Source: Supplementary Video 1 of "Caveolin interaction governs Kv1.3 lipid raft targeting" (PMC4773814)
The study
The authors ask how the voltage-gated potassium channel Kv1.3 is placed in the plasma membrane, and whether the protein caveolin 1 (Cav1) matters for this. They compare HEK 293 cell lines with different Cav1 levels, using biochemistry, microscopy and electrophysiology.

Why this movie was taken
It is the single particle tracking example for HEK Cav- cells, the line used as the without-Cav1 condition; a companion movie shows HEK Cav1 cells. Live cells were filmed by TIRF, which images the cell surface next to the coverslip, 24 h after transfection with Kv1.3LoopBAD (a YFP-tagged channel with an extracellular biotin acceptor site) and the biotin ligase BirA. Surface channels were labelled for 5 min with streptavidin Qdots 655 and filmed at 37 °C within the hour. White dots are probably Qdots and blue probably the YFP-tagged channel; the colours are not stated. Single panel, 273 frames. No clock or scale bar; the frame interval is unsure (the text gives 0.5 s resolution, but the methods give a different, apparently misprinted rate).

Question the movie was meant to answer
How are Qdot-labelled Kv1.3 channels distributed on the surface of these cells, and how do they move over time, individually and relative to one another?

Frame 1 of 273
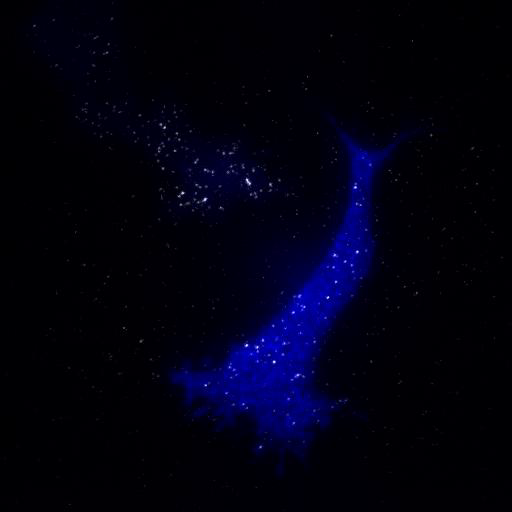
Kv1.3 is a tetrameric potassium channel, made in the ER and delivered to the plasma membrane, where it can diffuse, be held by lipid domains or scaffolds, or be internalised. Here BirA biotinylates the channel's extracellular loop, and streptavidin Qdots, which cannot cross the membrane, tag only channels exposed at the surface. YFP should report the whole channel pool within TIRF reach, including any in vesicles or ER just beneath the membrane. The experiment asks whether, with little Cav1, surface channels roam independently or stay confined or grouped; one still frame cannot show mobility.

The bright transfected cell is elongated and adherent, with a forked, drawn-out process at one end and a broad, ragged, spread margin at the other. Its channel signal, presumably YFP, fills the footprint with mild mottling, while Qdots mark a sparse subset, mostly as separate points over the cell body with a few close groups. Few sit in the thin outer margin. A neighbouring cell carries denser Qdots and brighter clumps despite very weak YFP, so Qdot number does not simply follow total channel; differing BirA levels or surface delivery might explain this. Scattered dots beyond both cells are probably Qdots stuck to glass, useful as an immobile reference. Grouping could also reflect Qdot aggregates or multivalent streptavidin crosslinking tetramers.

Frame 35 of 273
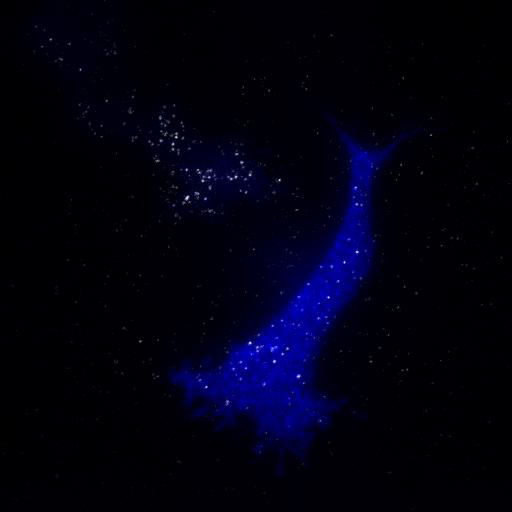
Surface Kv1.3 in the bright cell appears split between channels that stay put and channels that move. Glass-stuck Qdots hold position, so stage drift cannot explain the rearrangement. The cell outline does not change at all, which may mean that one YFP picture is being repeated, so it cannot exclude slow crawling or report the bulk channel pool. Several Qdots in the narrow neck, mid-body and spread end remain at nearly the same sites, probably because their channels are tethered or confined. The small group along the mid-body edge keeps about the same share of the cell's Qdot signal while some of its points change place. Channels elsewhere have moved to new positions, as expected of independent diffusion, although Qdot blinking could mimic some of these losses and gains.

The neighbouring cell's Qdots rearrange more extensively. Its brightest clump opens into a looser set of points within about the first ten frames, and different groupings are present later. That argues against this clump being a stable Qdot aggregate or crosslinked patch, and suggests chance encounters or short-lived association. Bulk channel distribution could be steady while individual molecules redistribute, but an unrefreshed YFP picture would look the same.

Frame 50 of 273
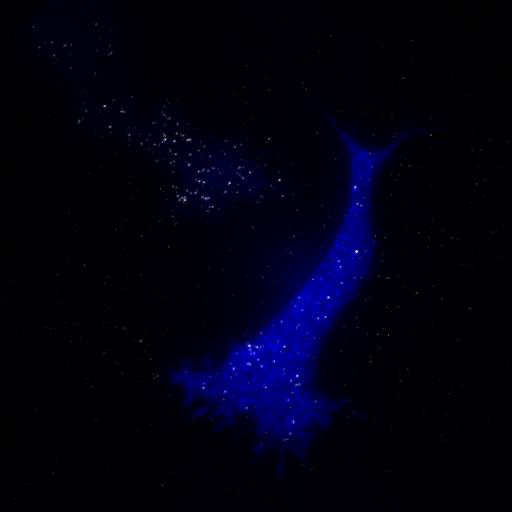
Surface Kv1.3 in the bright cell keeps the same two behaviours: some channels stay put while others redistribute around them. Qdots in the neck, at the top of the body and in mid-body keep their sites, so these channels are probably tethered or confined, with little Cav1 available to hold them. At the mid-body edge, one bright Qdot persists while its neighbours change, and different points now occupy the spread end. This fits mobile channels passing near held ones rather than one rigid cluster, though blinking could contribute.

The visible Qdot number rises and falls across both cells and the glass together, often from one frame to the next. That is an imaging fluctuation, not channel delivery or internalisation, so only changes of position, or changes relative to the rest of the field, say something about the channels.

The neighbouring cell's lower margin again shows close groups around much the same place. Although their composition changes, some local retention there is possible, so my chance-encounter reading is less secure.

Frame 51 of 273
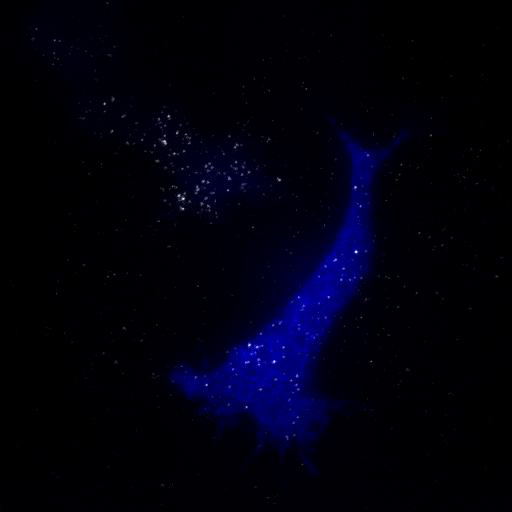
The bright cell is remodelling its adherent edge, mostly by withdrawal. The broad ragged margin has pulled back into a rounded lobe on one side and discrete thin projections at the tip, and one arm of the forked process is shorter. Actin-driven protrusion and retraction, leaving retraction fibres, would explain this.

A change this large within one frame, after an almost fixed outline, probably means the YFP picture is refreshed only occasionally, or that time was skipped. The Qdots carry straight on across it, so a held YFP picture is the better explanation.

Surface Kv1.3 in the neck, at the top of the body and at the mid-body edge holds its sites through this change, as do some points near the spread end. These channels are therefore not simply carried along with the moving margin; tethering or confinement is likely, though Qdots bound to glass beneath the cell could look the same. Other points between them redistribute, and the neighbour's lower-margin group persists with altered membership, consistent with some local retention.

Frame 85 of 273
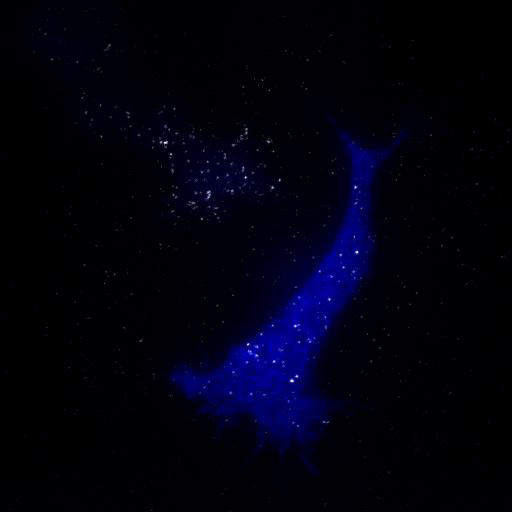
Surface Kv1.3 keeps its mixed behaviour in the bright cell, with some channels held and others exchanging around them. Qdots in the neck, at the top of the body and in the lower mid-body stay at their sites. The upper neck Qdot and the lower mid-body one stay as tightly in place as Qdots on the glass, whereas most of the others wander further than glass Qdots do, so much of this surface pool is mobile or loosely confined. The mid-body edge keeps a close group whose members change. Near the spread end, a close pair that was already there at the start of the interval brightens, so two Qdots lie side by side there rather than meeting now.

The neighbouring cell's lower-margin clump disperses early, and later groupings form along that margin rather than at its original spot, as crowded, mobile channels would. At least one Qdot on that margin keeps its place, so local retention is not excluded. A tight group higher in that cell recurs at nearly one place, making it the better candidate for a held patch.

The bright cell's edge, down to its fine projections, is unchanged, which supports a held YFP image and leaves cell motility unresolved. Qdot number still fluctuates across cells and glass together, so it does not report channel turnover.

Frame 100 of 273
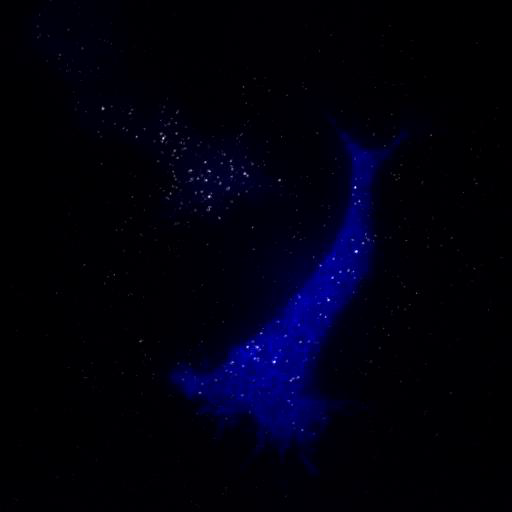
Surface Kv1.3 on the bright cell still divides into held and exchanging channels. The single Qdots in the neck, at the top of the body and in mid-body remain at their sites, as does one near the mid-body edge group, so confinement or tethering continues with little Cav1. The close pair near the spread end is also still there, though dimmer. Its persistence suggests that two channels are held near one another, or that the Qdots are stuck together or to the glass. Around these, other channels change places, and the edge group loosens without leaving its area.

The neighbouring cell's lower-margin groupings break up over the interval, leaving scattered points and one brighter spot, again suggesting brief encounters among mobile channels. Its higher group loosens too but keeps a bright point close by, so it remains only a tentative held patch.

Fewer Qdots show on cells and glass alike, so the thinning does not indicate internalisation. The YFP outline is unchanged, adding nothing on motility.

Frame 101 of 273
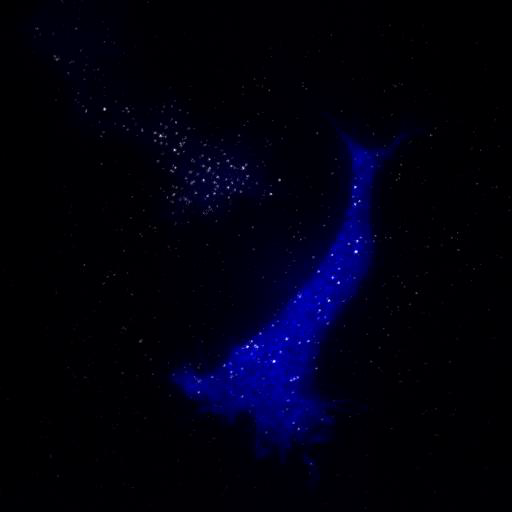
The bright cell's spread end is remodelling again, withdrawing in one place and extending in another. The ragged edge on the underside near the lobe has pulled in and several fine projections have gone, while the tip has broadened and short new projections reach out along the opposite flank. A faint strand beyond the tip, now largely separate from the body, carries a Qdot point. Actin-driven protrusion beside retraction, with the strand left as a retraction fibre, is the likely cause. This second jump comes 50 frames after the first, which strengthens the idea that the YFP image is refreshed periodically; the margin probably changed gradually between updates, so the cell is motile after all.

Surface Kv1.3 in the neck, at the top of the body and in mid-body keeps its sites, as do the edge group's brightest members and a short row near the spread end. These channels stay uncoupled from the margin, or their Qdots are glass-bound. Upper-body points rearrange around them.

In the neighbouring cell, the brightest lower-margin spot has gone and the higher group's bright points have shifted, fitting mobile channels or blinking rather than a rigid patch.

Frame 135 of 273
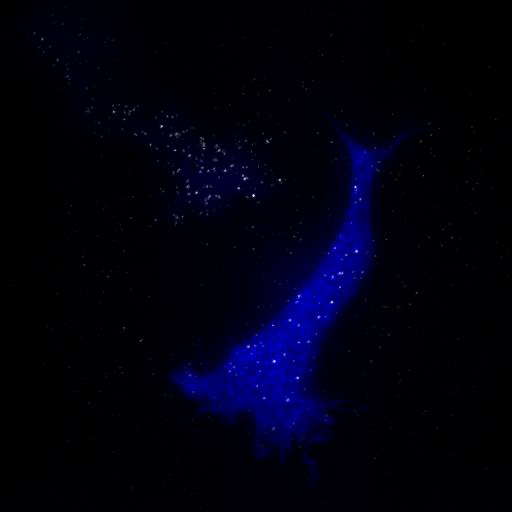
Kv1.3 on the bright cell still shows held channels among exchanging ones. The single Qdots in the neck, at the top of the body and in the lower mid-body keep their sites throughout, whereas upper-body channels shift from frame to frame, form brief close groups and then rearrange. The mid-body edge group has thinned to a few points around a persistent one. The short row near the spread end is down to about one: its second member kept its site until about frame 121 and then disappeared abruptly, as a Qdot going dark or a channel leaving would both do.

In the neighbouring cell, a lower-margin cluster gathers, lasts several frames in one place and then spreads out. Crowded, diffusing channels meeting by chance or associating briefly would do this, though blinking may add to it. The higher group has scattered, so it no longer looks like a held patch. One Qdot at that cell's pointed end stays fixed throughout, marking either a tethered channel or a glass-bound dot.

The unchanged YFP outline again fits a held image.

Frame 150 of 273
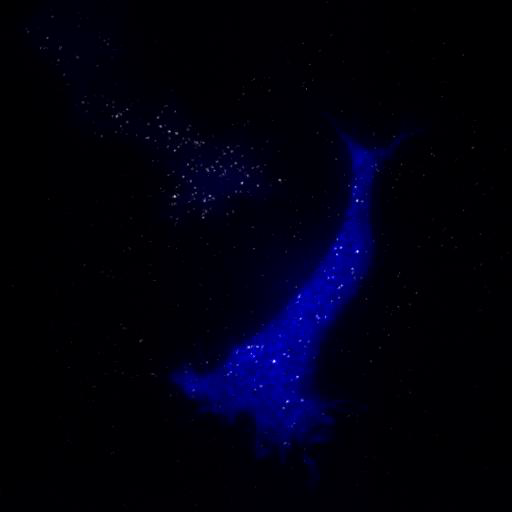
Surface Kv1.3 on the bright cell still combines long-lived sites with local exchange, and this interval shows how much blinking can shape that picture. Near the spread end, a second Qdot dark for 27 frames is seen again at frame 149 within a small fraction of a Qdot width of its old site. The same held Qdot coming out of a dark spell explains that better than a new arrival. In the neck, the upper Qdot stays exactly in place. The lower signal dips at frame 135, then reappears brighter about one Qdot width away, which a short hop or a second nearby channel could explain. Top-of-body and lower mid-body Qdots keep their sites, and other mid-body points persist but dim with the field. Upper-body channels regroup, and the edge group regains close neighbours around its persistent member.

In the neighbouring cell, a lower-margin grouping forms briefly and loosens, consistent with transient encounters. A bright Qdot on that margin lasts most of the interval, then disappears, while the pointed-end Qdot stays fixed. The unchanged YFP outline adds nothing on motility.

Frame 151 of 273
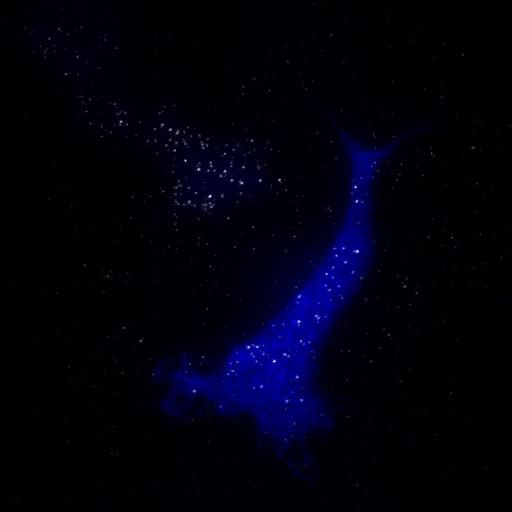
The bright cell is both extending and withdrawing its adherent margin. Its side lobe has sent thin, looped membrane beyond the former edge, enclosing a darker gap where membrane is probably absent or lifted out of TIRF reach. Meanwhile, the fine projections on the opposite side of the spread end have gone, and the strand at the tip is now a faint fringe. Actin-driven ruffling and retraction would explain this. A third jump at a 50-frame spacing makes periodic YFP refresh very likely, so the change probably accumulated gradually.

Surface Kv1.3 in the neck, top of the body, mid-body and edge group keeps its sites. A Qdot within the reshaped lobe also stays put while brightening, so these channels are held independently of the margin, or their Qdots are glass-bound. Upper-body channels are again rearranged.

In the neighbouring cell, one bright lower-margin Qdot is lost as a close group appears further along, fitting blinking or mobile channels. More Qdots show on cells and glass alike, so this is not delivery.

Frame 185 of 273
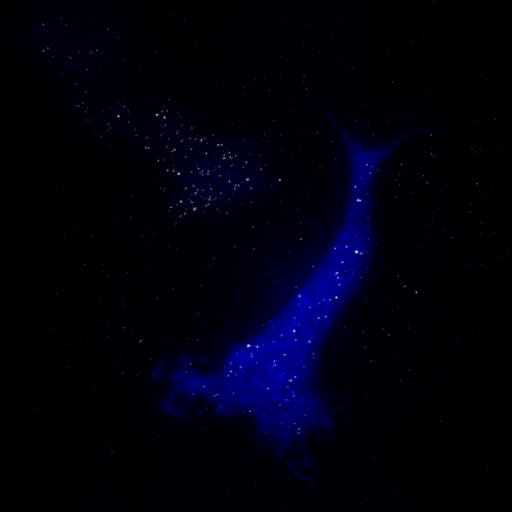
Surface Kv1.3 on the bright cell keeps its mixture of held and mobile channels. Sites in the neck and at the top of the body persist, and the neck Qdots change brightness independently, as blinking dots on tethered channels would. The edge group contracts to one bright persistent point with fewer companions. A bright mid-body Qdot recurs at slightly shifted positions, suggesting a channel wandering within a small area, though different channels could pass through it. The lasting pair near the spread end is still present but dim at the end, while a pair closer to the tip fades. The lobe Qdot dims to a faint point at its old site, so it has not clearly left.

In the neighbouring cell, channels crowd progressively along the lower margin. Dense groups form there from about frame 165 and recur, changing shape and membership, until they ease in the last few frames. Enrichment that lasts while its members change suggests loose retention in this region as well as chance encounters, with blinking contributing. Its pointed-end Qdot remains fixed. The unchanged YFP outline is uninformative.

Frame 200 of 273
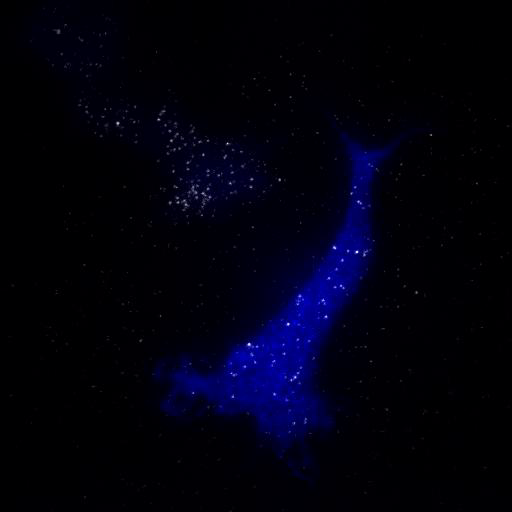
Surface Kv1.3 in the neighbouring cell crowds further along the lower margin. Qdots there condense early into a dense patch, whose internal arrangement keeps changing while the patch stays near the same place to the end. This region now holds about 30% of the Qdot signal on that part of the cell, against under 20% near frame 130. Qdot number rises and falls on cells and glass together, but that cannot change the share in one region, so the crowding is real. Purely chance encounters are a poor fit: mobile channels may be loosely retained in this region, perhaps by cortical actin corrals or membrane folding, without forming a rigid cluster.

On the bright cell, Kv1.3 at the neck, top of the body and mid-body edge holds its sites, though some of the edge point's companions differ. Other upper-body channels redistribute, and a small group now surrounds a recurring mid-body point. The pair near the tip has been replaced by separated points, so close pairing there was not lasting. The YFP outline is unchanged.

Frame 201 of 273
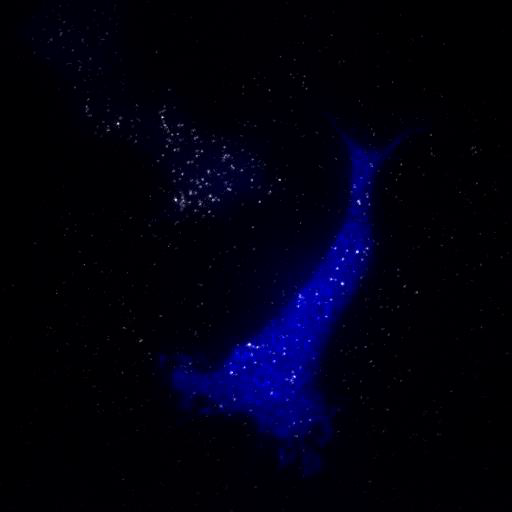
The bright cell has redistributed its adherent margin. The side lobe has withdrawn most of the looped membrane it had extended, leaving a blunter end with ragged remnants. The spread end now sends patchy, gap-enclosing membrane outward at the tip and along one flank, where only a faint fringe and a smooth shoulder lay before. Actin-driven ruffling, with local loss and renewal of adhesion, probably underlies this. A fourth jump after 50 frames again fits periodic YFP refresh, so these changes probably built up gradually.

Surface Kv1.3 at the neck, top of the body, mid-body edge and the small lower mid-body group keeps its sites, supporting confinement away from the margin, or Qdots on glass. A bright central Qdot has vanished and the pair near the tip has faded or separated, through movement or blinking.

In the neighbouring cell, the dense lower-margin patch has loosened, with its tightest group now at one end. Any retention there holds channels within a region, not at a fixed spot.

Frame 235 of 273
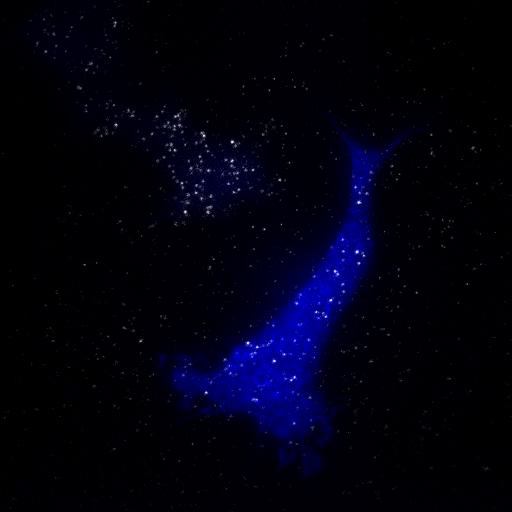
Kv1.3 in the neighbouring cell spreads out from the crowded lower margin. The patch stays recognisable for roughly the first two-thirds of the interval, even as Qdots dim and brighten everywhere. It then opens out, its share of that cell's Qdots falling by about a third, and leaves a few small groups along the edge while points crowd higher in the cell. Retention there is therefore loose, as expected of leaky cortical corrals or membrane folds, though blinking adds to the regrouping.

On the side facing the bright cell, a compact cluster of Qdots appears from about frame 209, where almost none lay before. It stays close together but changes shape until about frame 225, then scatters. The neighbour is probably extending a thin process that carries surface channels; the held YFP image would not yet show it.

On the bright cell, Kv1.3 at the neck, top of the body, mid-body edge and lower mid-body keeps its sites, again fitting tethered channels or glass-bound Qdots. Between them, channels form new close groups in the upper and central body late on, while a loose group along the upper flank thins. The pointed-end Qdot remains in place.

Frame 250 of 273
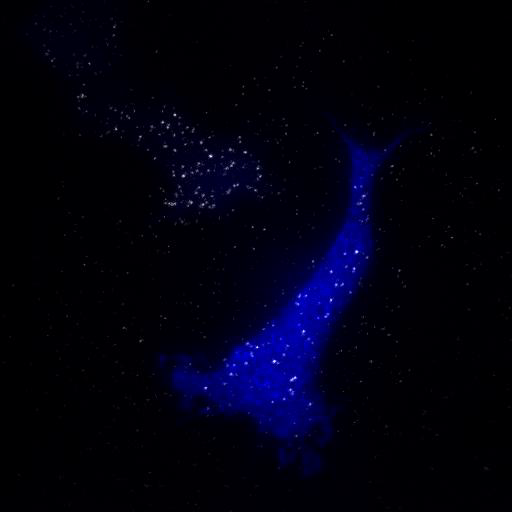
Kv1.3 in the neighbouring cell is still loosely enriched along the lower margin. Qdots recur there as a compact group that rearranges, fades along with Qdots everywhere, and is followed at the end by a string of points along that edge. Leaky corrals or membrane folding may keep channels in this region while letting them move. A small group higher in the cell lasts about ten frames and then thins, longer than a single brief encounter but still not a stable cluster. A few Qdots still occupy the strip beyond that cell's old edge, toward the bright cell. The pointed-end Qdot, steady until frame 248, is dark in the last two frames; a dark spell or loss could explain it.

On the bright cell, the close groups in the upper and central body loosen within a few frames, which favours brief encounters or blinking over stable clusters. The Qdots at the top of the body, one at the mid-body edge and those in the lower mid-body stay put, fitting tethered channels or glass-bound dots. The YFP outline is unchanged.

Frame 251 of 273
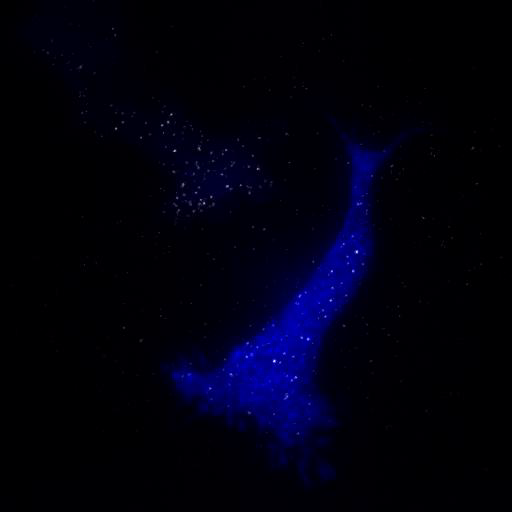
Both cells are rebuilding their adherent margins. In the bright cell, the gap-enclosing membrane at the spread end has given way to patchy strands at the tip and a fuller flank, while short projections now fringe the lower edge. The side lobe has lost its faint outer loops and its end is brighter, probably through closer contact with the glass or membrane folding there. The neighbouring cell now shows a faint, thin extension toward the bright cell, where its Qdots had already gathered. That supports a new process carrying surface channels. Continuing actin-driven protrusion and retraction would explain this. The fifth jump at the same 50-frame spacing again suggests that it built up gradually between YFP refreshes.

Surface Kv1.3 at the top of the body, in the lower mid-body and at the mid-body edge holds its sites through the reshaping, so confinement, or Qdots on glass, remains likely. The edge point and the close pair near the spread end are dimmer but in place, while the upper neck Qdot is dark. Because Qdots dim on cells and glass alike, blinking or dimming explains this better than internalisation does.

The neighbouring cell's lower-margin string has become a looser group in the same region, consistent with leaky retention.

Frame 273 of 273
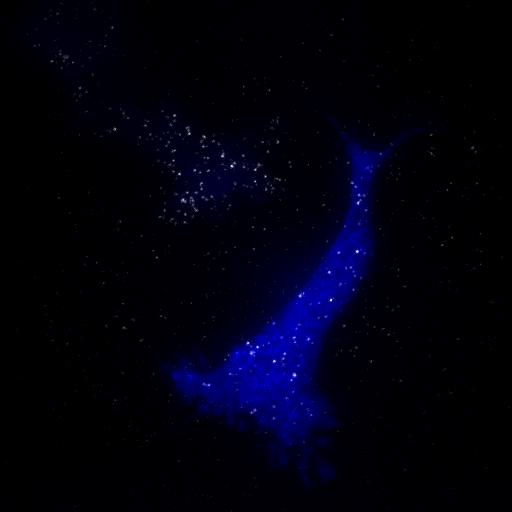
Surface Kv1.3 ends the movie as it began, mostly dispersed as separate points, with some channels held and others exchanging around them. On the bright cell, Qdots at the top of the body, in the lower mid-body and at the mid-body edge keep their sites, and the neck sites are clear again. The edge point brightens where it had only dimmed. Other points regroup, including a new close set along the lower edge of the body.

In the neighbouring cell, the pointed-end Qdot returns to its old site at frame 260 after eleven dark frames. This is a clear example of a Qdot that seems lost but was probably only dark. Channels remain loosely enriched along the lower margin through a rise and fall of Qdot signal shared with the glass. The groups there keep rearranging, which supports leaky regional retention over a rigid cluster. Qdots cluster again on the new extension facing the bright cell.

With little Cav1, these channels therefore look heterogeneous rather than uniformly free. Glass-bound Qdots, blinking and crosslinking remain possible contributors, and Cav1's role can only be judged against the HEK Cav1 movie. The YFP outline is unchanged.

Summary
Kv1.3 delivered to the plasma membrane can diffuse, be held, or be internalised; Qdots report only surface channels, while YFP reports the channel pool near the coverslip. With little Cav1, surface channels behave as a mixed population. On the bright cell, sites in the upper neck, at the top of the body, in the lower mid-body and at the mid-body edge are occupied in almost every frame from 1 to 273, while channels between them wander. On the neighbouring cell, the bright clump of frame 1 loosens within about ten frames. Channels crowd along its lower margin from about frame 160, peak near 190–200, spread by about 230 and regroup loosely by 250–273. From about frame 209 its Qdots also gather beyond its old edge, where YFP shows a thin extension at frame 251. The bright cell's margin changes at frames 51, 101, 151, 201 and 251, probably gradual actin-driven remodelling seen through a YFP image refreshed every 50 frames. Qdot counts fluctuate on cells and glass together, so they do not report delivery or internalisation. At 0.5 s per frame the movie would last about 2.3 min, but that interval is unsure.

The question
The movie answers in large part. Labelled Kv1.3 is mostly dispersed as separate points, with small close groups (frames 1, 85, 273). Individually, many Qdots can be followed from frame to frame. In successive 50-frame stretches, about 20–40% of those on the bright cell and under 20% on the neighbour stay as still as Qdots on the glass; the rest wander, though crowding causes some tracking errors. Other channels also form mobile and immobile populations, such as Eag1 in neurons [PMC2810327] and PIEZO1 [PMC12820997]. Relative to one another, wandering Qdots close enough to compare, yet resolved as separate, take uncorrelated steps on both cells, so no jointly moving pair was found. Several channels inside one unresolved spot could still move together. Dark spells of 11 and 27 frames, with return to the same place (frames 249–260 and 122–149), show that disappearance is not internalisation. Without a scale bar and a firm interval, diffusion rates remain unmeasured. In the single HEK Cav1 cell of the companion movie, Qdots wandered over shorter distances, consistent with Cav1 holding Kv1.3 in raft domains [PMC8248986], but one cell per condition, with unconfirmed timing, proves nothing.

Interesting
First, the neighbouring cell carries denser Qdots despite weaker YFP (frames 1, 201, 273). The bright cell may retain more channel inside, or the cells may differ in BirA level or biotinylation. The mismatch is clear; its cause is a guess. Measuring surface and total channel in the same cells, with a BirA reporter, would test this.

Second, several surface sites stay fixed while the bright cell's margin remodels (frames 51–251). Those in the upper neck and lower mid-body are as still as Qdots on the glass, so they may be glass-bound. The mid-body edge Qdot drifts slowly by more than one Qdot width, which glass dots do not, so it is more probably a confined channel. Untransfected or no-BirA controls, an adhesion marker and actin disruption would help.

Third, Kv1.3 crowds along the neighbour's lower margin, then loosens (frames 160–235). Leaky actin corrals or folded membrane could do this; confidence is low, from one cell. Continuous tracking with a membrane dye and an unrelated Qdot-labelled membrane protein, with and without latrunculin, would distinguish them.

